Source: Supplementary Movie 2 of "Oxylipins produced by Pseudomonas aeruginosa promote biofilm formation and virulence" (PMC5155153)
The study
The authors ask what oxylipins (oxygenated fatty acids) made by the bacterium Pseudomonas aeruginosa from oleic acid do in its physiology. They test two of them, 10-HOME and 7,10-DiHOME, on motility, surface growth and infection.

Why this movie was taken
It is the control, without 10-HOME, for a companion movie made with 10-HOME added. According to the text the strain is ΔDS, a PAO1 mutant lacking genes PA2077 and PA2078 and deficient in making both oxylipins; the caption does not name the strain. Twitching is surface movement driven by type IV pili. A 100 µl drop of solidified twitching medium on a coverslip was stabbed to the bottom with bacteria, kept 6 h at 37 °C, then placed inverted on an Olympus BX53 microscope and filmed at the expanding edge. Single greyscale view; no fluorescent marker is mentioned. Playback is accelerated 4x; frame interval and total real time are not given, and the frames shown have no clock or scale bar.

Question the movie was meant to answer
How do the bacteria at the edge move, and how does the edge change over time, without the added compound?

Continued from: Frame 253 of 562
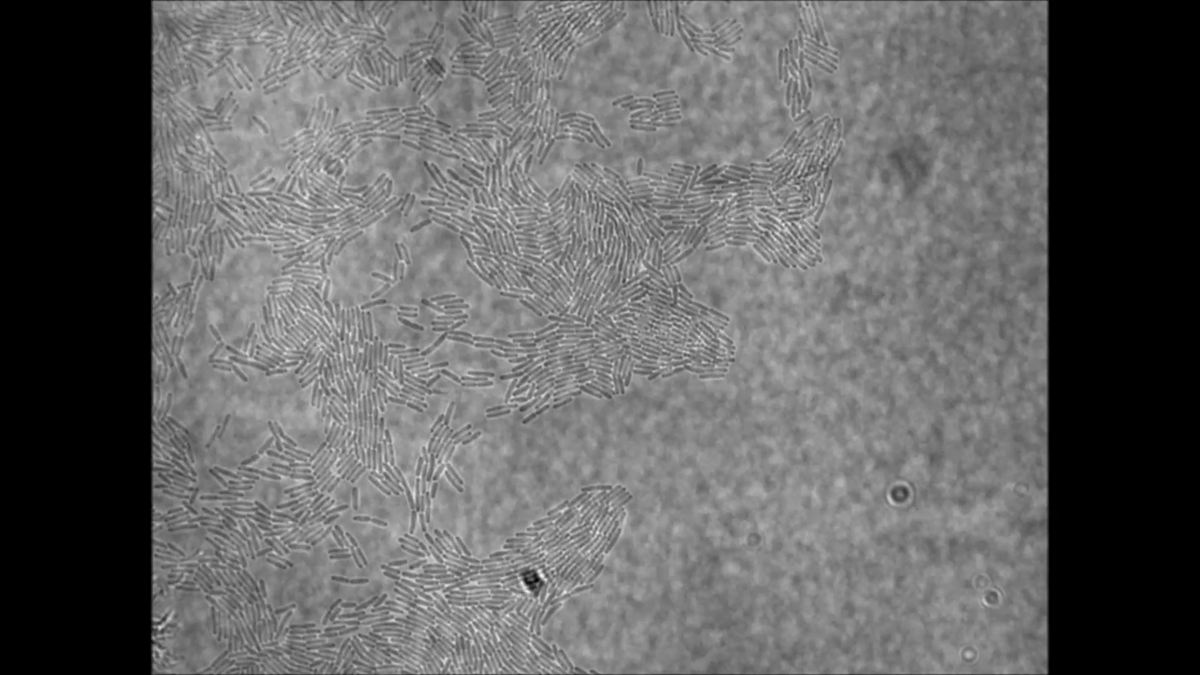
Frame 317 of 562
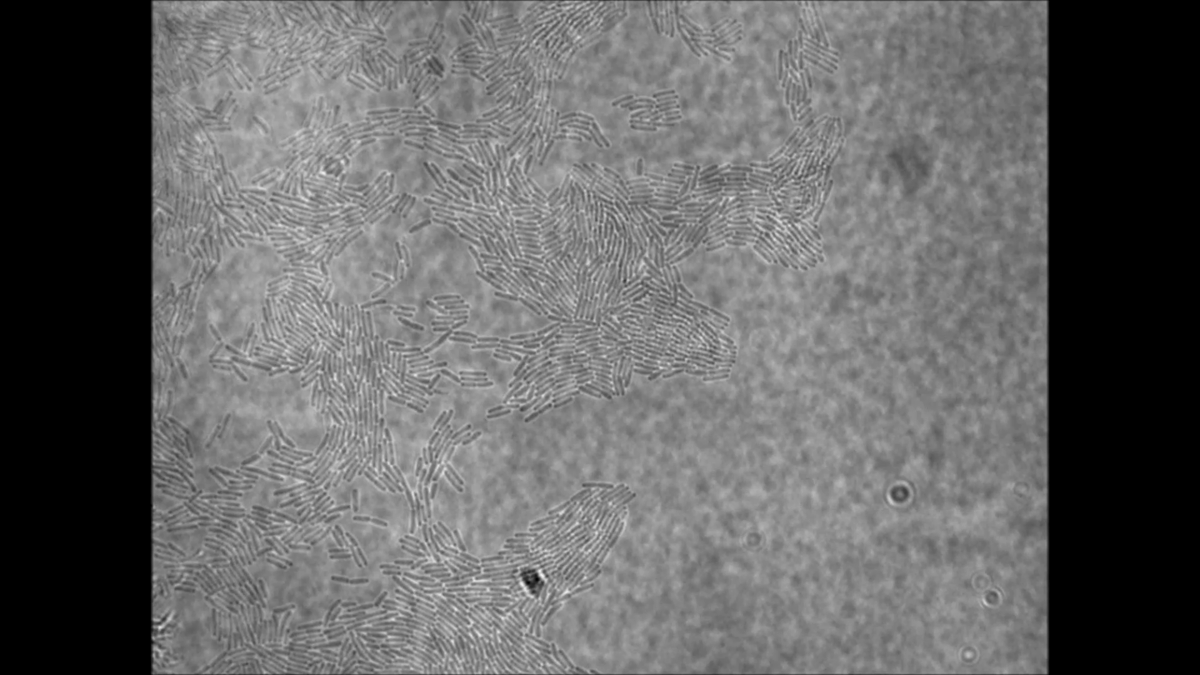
The front keeps creeping by small cohesive steps, but the cells behind it move farther. The lowest raft gains roughly a tenth of a cell length along its aligned rods and the middle raft nearly as much, while the forked raft's tips essentially hold. Rods at the tips keep their neighbours, and none moves ahead alone. Behind the middle raft, rods slide toward it by about a fifth of a cell length, the fastest by about a third, and part of the rear flank of the main mass follows by up to about two fifths. The main inner stream also keeps sliding along its own axis. A rod at the top of the loose Y-shaped group slips back beside its neighbours by a third to a half of a cell length, while isolated rods in the gaps do not move.

Cells are therefore being fed toward the raft faster than its tip advances, so the rods must pack, realign or fan out within it. Elongation could add slightly to an outward push, but it would not draw the rear edge forward. Pulling through pili and cell contacts explains both better, though no pili are visible.

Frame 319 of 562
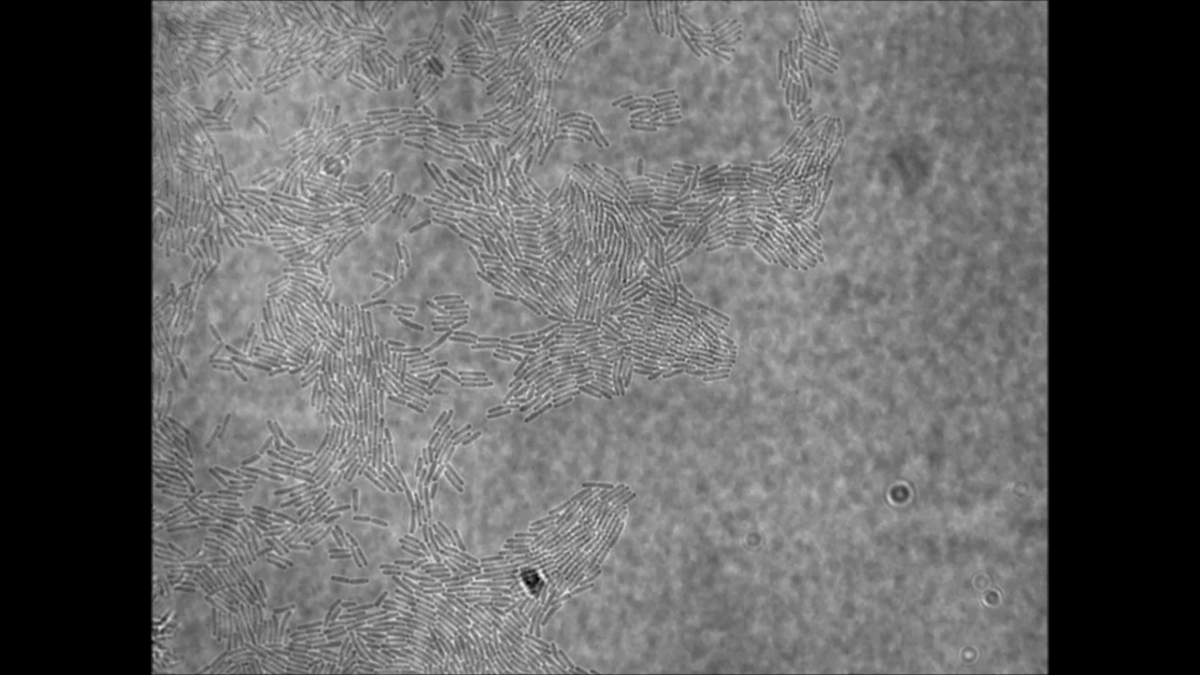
The colony did not visibly change over these two frame steps. The rods in both lobes of the forked raft keep their neighbours and angles, the middle and lowest rafts gain no ground, and the loose Y-shaped group and lone rods stay put. At the lowest raft's recent pace, about a tenth of a cell length in 64 frames, its tip would gain only a few thousandths of a cell length here, so this stillness is compatible with continued creep.

The upper lobe and the small file of rods beside it lie almost pole to flank, well within the several-micrometre reach known for type IV pili, yet neither group shifts toward the other. Any pili joining them are therefore producing no resolvable net pull at this moment, although the interval is too short to say whether they are idle, absent or balanced by adhesion.

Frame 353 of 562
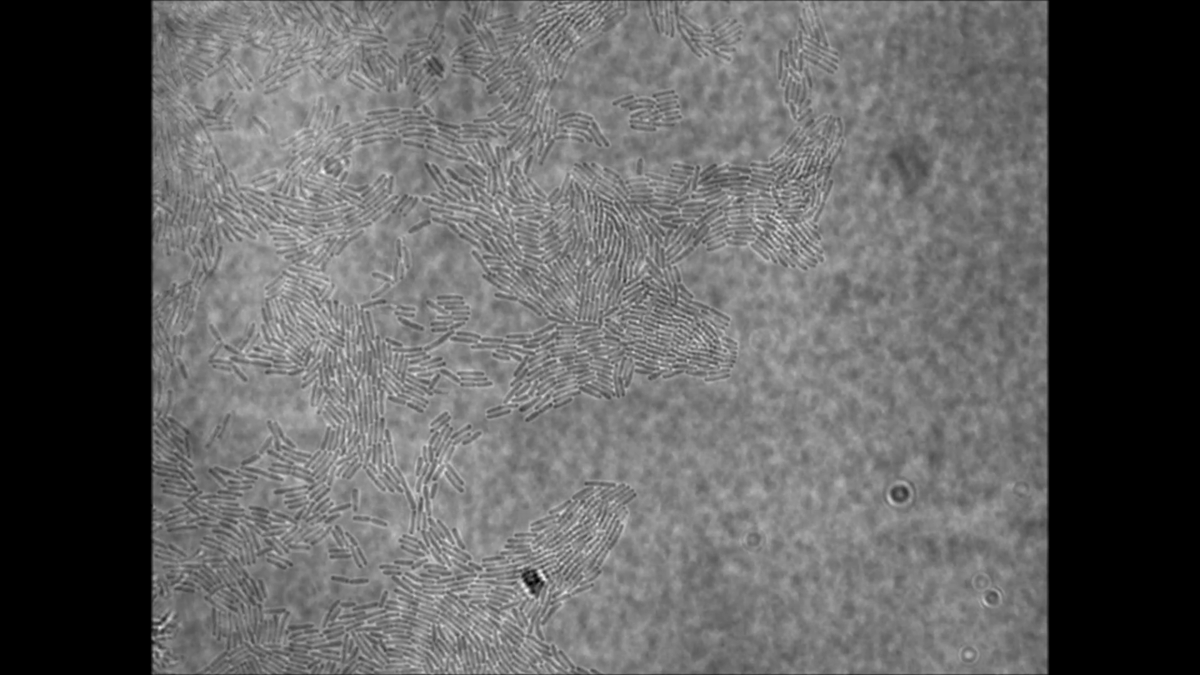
The front gains little over this interval, at most about a twentieth of a cell length at the lowest raft, but rods behind it keep moving. In the main inner stream they slide along the axis by about a tenth of a cell length, the fastest by nearly a fifth, and rods in the neck of the forked raft move toward the lobes by about a tenth. The loose Y-shaped group and the isolated rods behind show no clear slip, so this is not drift of the specimen.

The forked raft shows where such motion is taken up. Between its two lobes, rods curve around one another in a small whorl that does not visibly turn as a whole, although some of its rods shift by up to a tenth of a cell length. In other work on twitching *P. aeruginosa* monolayers, such misaligned points can be sites of active cell rearrangement. Rods arriving along the neck meet cells pointing in other directions, which probably turns or blocks them and may help explain why the lobe tips advance less than the neck.

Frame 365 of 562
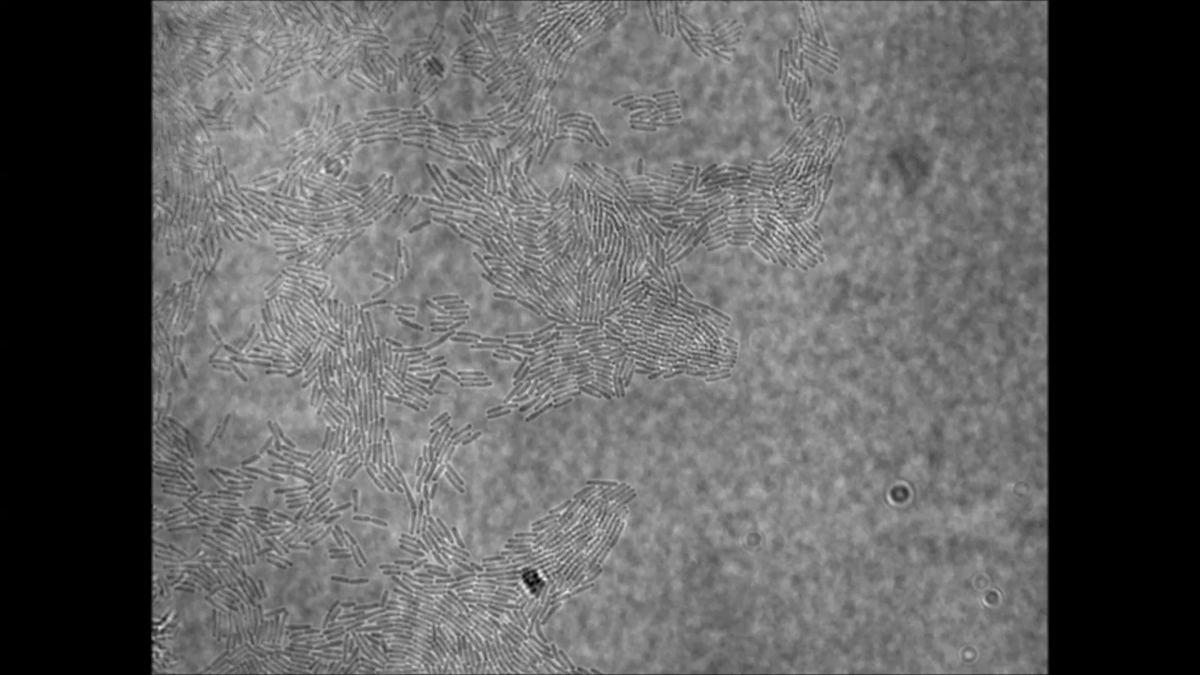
The colony did not visibly change over these twelve frame steps. All three raft tips hold their ground, and the inner streams, the loose Y-shaped group and the lone rods in the gaps keep their angles. At its recent pace the lowest raft would gain only about a fiftieth of a cell length, and even the sliding inner stream only a few hundredths, so both could continue unseen.

The sparse region behind the front is informative because its rods have free space around them, yet they have stayed still through the longer intervals in which crowded streams slid. Crowding is therefore not what immobilises them; surface adhesion, idle pili or the lack of neighbours to pull on are more likely. Some of these isolated rods look like two short cells joined pole to pole, probably sisters from a recent or nearly finished division. If so, the population has been growing, but no cell visibly elongates or separates here, so growth within the film is probably slight.

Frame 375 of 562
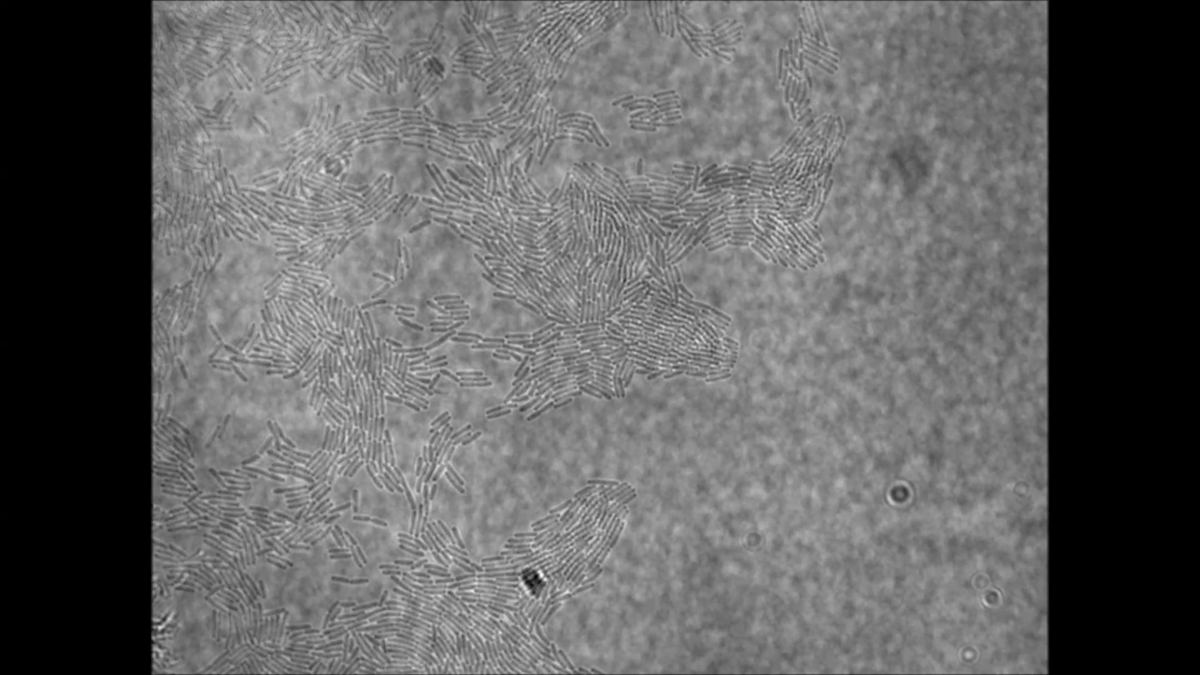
The front did not visibly change over these ten frame steps: all three raft tips hold their ground, the whorl between the fork lobes neither turns nor loosens, and lone rods keep their positions. At its recent pace the lowest raft would gain less than a fiftieth of a cell length, so creep may continue unseen. The main inner stream is the exception. Its faster rods slip along the stream by nearly a tenth of a cell length, quicker than in the preceding frames, which probably marks renewed pulling between aligned neighbours.

The small island of side-by-side rods in the gap behind the forked raft adds a contrast. Its cells have both neighbours to pull on and open surface around them, yet the group neither travels nor rearranges. Neighbour contact plus free space is therefore not enough to produce visible movement, which makes the lone rods' stillness weaker support for neighbour-dependent motility. Adhesion, infrequent pilus retraction or pulls that cancel within the group could each hold it; the frames cannot separate these.

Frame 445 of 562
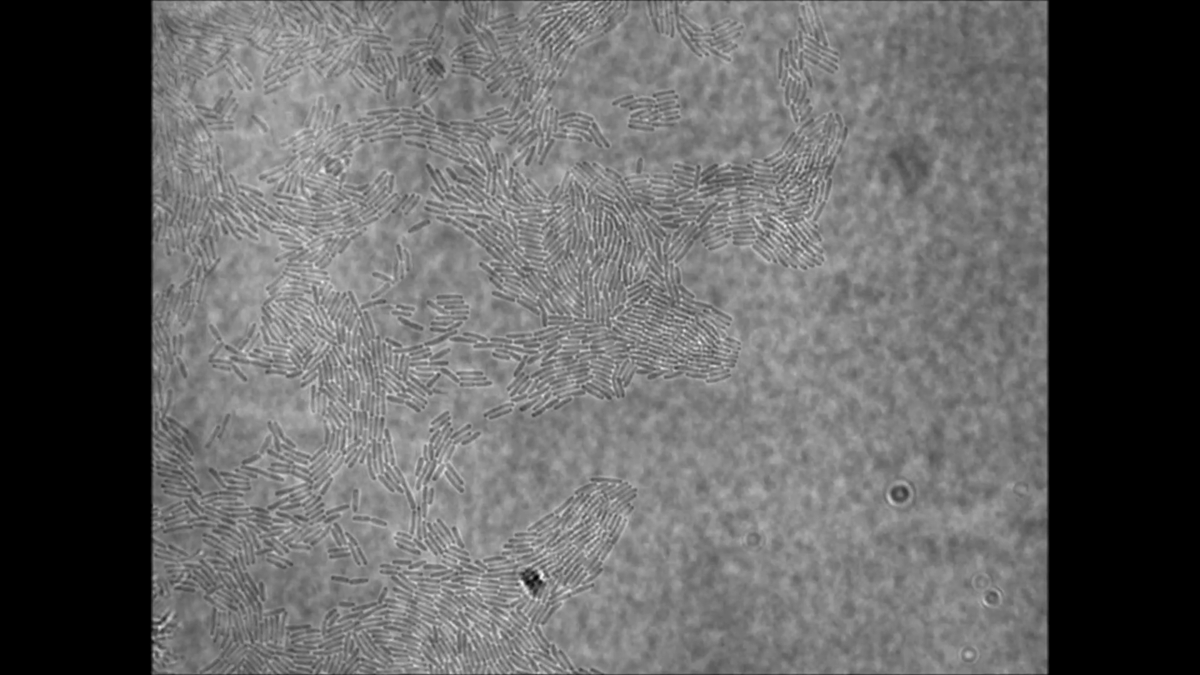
The colony is in strong internal motion again, most of all in the main inner stream. Its rods slide along the stream's axis by about a third of a cell length, the fastest by more than half, shearing past slower files at the margin. Rods behind the middle raft and in the neck of the forked raft also move forward, by a tenth to a sixth of a cell length and locally about a quarter. At the edge the gain is smaller: the upper lobe of the forked raft, the lowest raft and the middle raft each creep outward by roughly a twentieth to a sixth, as cohesive groups, while the lower lobe holds. Isolated rods and the small island stay put apart from hardly measurable jitter, which excludes whole-specimen drift.

Rods with the same surroundings moving at different speeds side by side point to active pulling along neighbours. Elongation cannot easily carry a cell half its length past an adjacent one without visible lengthening. The upper lobe advancing while its neighbour holds shows that flow along the shared neck is divided unequally, probably according to how each lobe's rods are aligned and held.

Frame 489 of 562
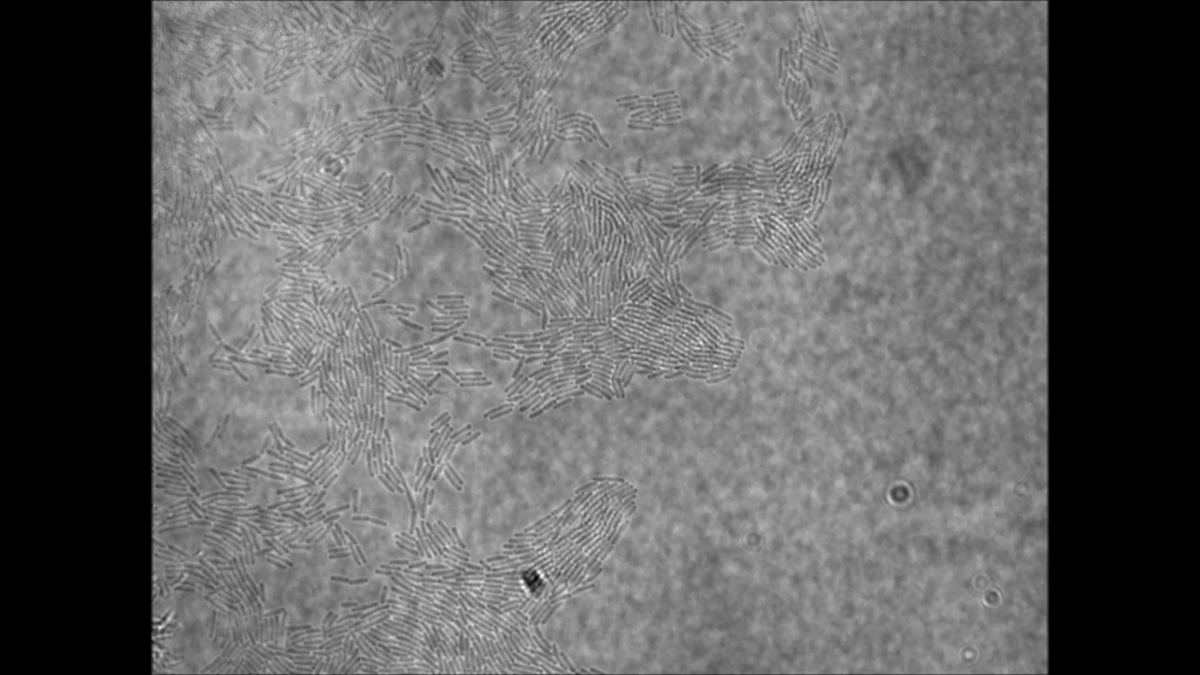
The front keeps creeping slowly, with the middle raft ahead: its blunt tip gains about a twentieth to a tenth of a cell length along its aligned rods. The forked raft, including the upper lobe, and the lowest raft gain little or nothing. The main inner stream still moves more, its rods sliding by roughly a seventh of a cell length and the fastest by about a quarter, and part of the main mass's rear flank follows the front. The thread joining the middle raft's rear to the inner stream begins to part at its end contact. Fading of the rearmost cells is a focus change; isolated rods that stay clear keep their positions.

Flow behind the edge and advance at the edge are therefore only loosely coupled: the stream can run while two of the three rafts nearly stand still. A local balance of pull, alignment and adhesion probably decides whether sliding rods push a tip outward or only rearrange the interior. Growth would be expected to act everywhere at once, so it is a weaker explanation for such uneven motion.

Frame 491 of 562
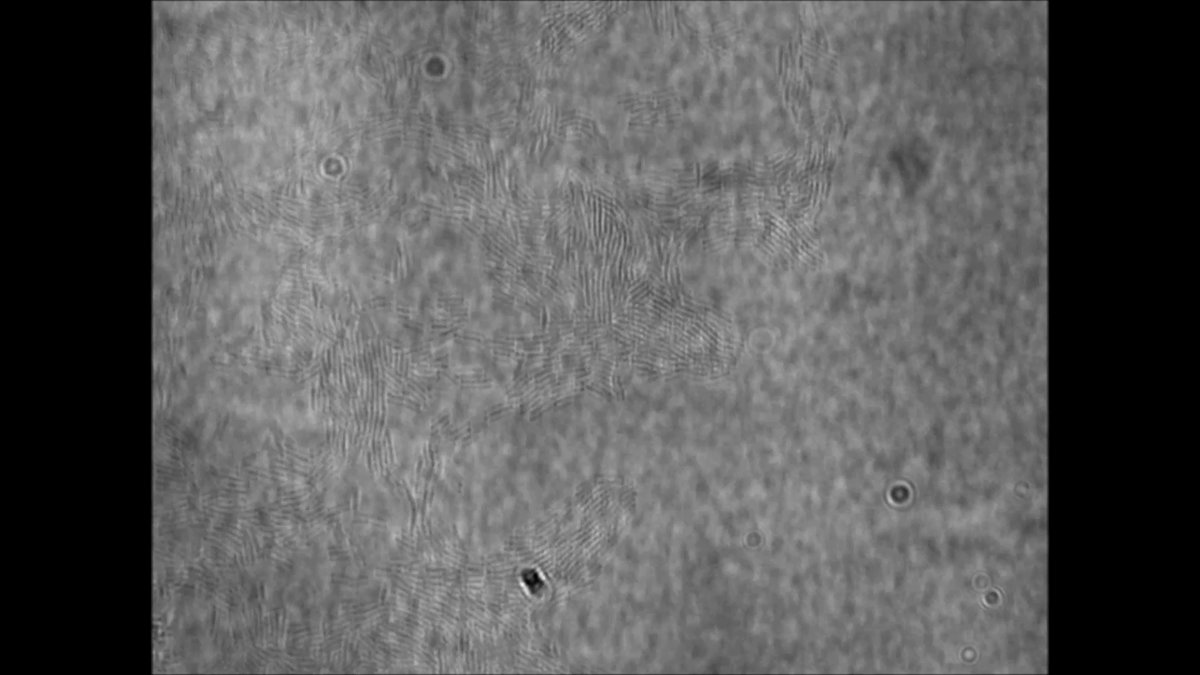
The colony stays in place. Its rods vanish for a single frame and are already returning, faintly, in the same arrangement, so this is another focus loss rather than dispersal. The forked, middle and lowest rafts reappear with the same outlines, and the main inner stream, the loose Y-shaped group and the small island behind the front lie where they were. Real detachment would not let hundreds of cells return to their old neighbours and angles.

The persistent pattern fits a thin layer held by surface adhesion, cell contacts and confinement at the agar interface. The rods are still too blurred to measure creep of a tenth of a cell length, so the middle raft's recent lead can be neither confirmed nor refuted here. The match does argue against any large rearrangement or long unrecorded gap. Advance should be judged again only once the cells are sharp, because defocus can shift their apparent edges.

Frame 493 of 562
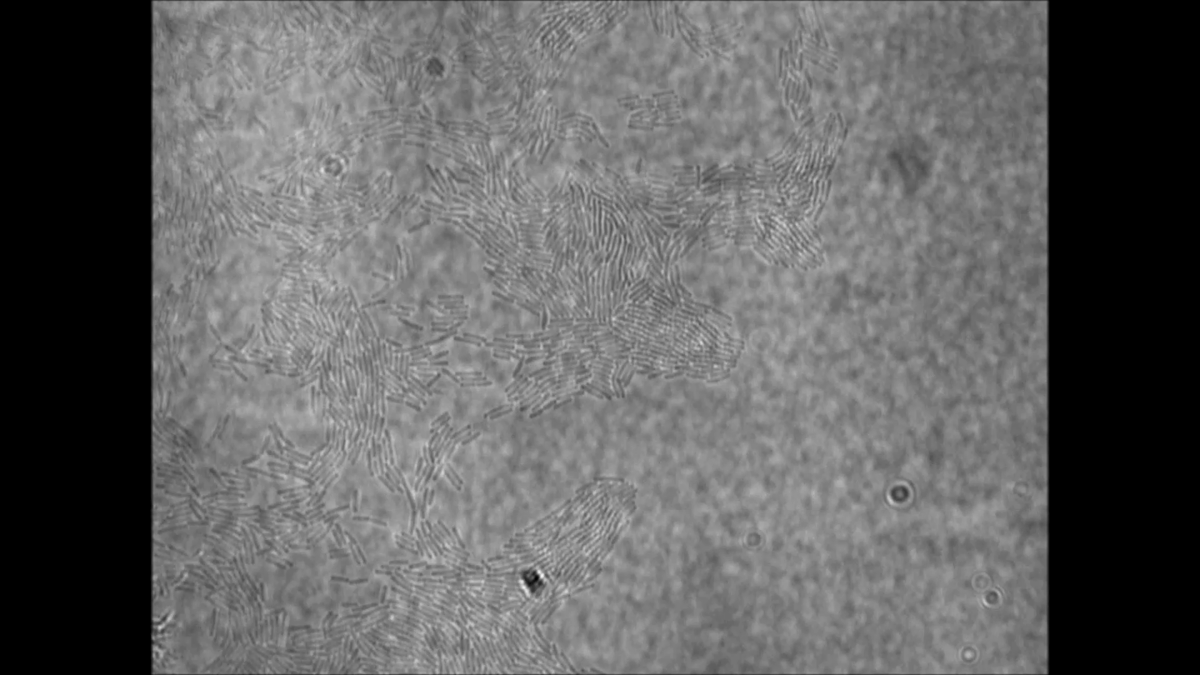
The colony held its arrangement through the focus loss: the rods are sharp again with the same rafts, streams and gaps, and the loose Y-shaped group and the small island lie where they were. The outermost rods of the upper fork lobe and the rim of the middle raft stand out more fully now, but they were blurred before, so this is not an advance. Creep at the earlier pace would be far too small to see in two frame steps.

The recovered detail shows how polarity may matter at the edge. In both fork lobes, rods point largely along their own lobe, so many tip cells probably face open surface with a pole, where type IV pili assemble. That geometry would let each lobe pull in its own direction, consistent with the upper lobe's earlier separate advance, although growth along aligned rods would push the same way. No pili are visible, so this remains inference.

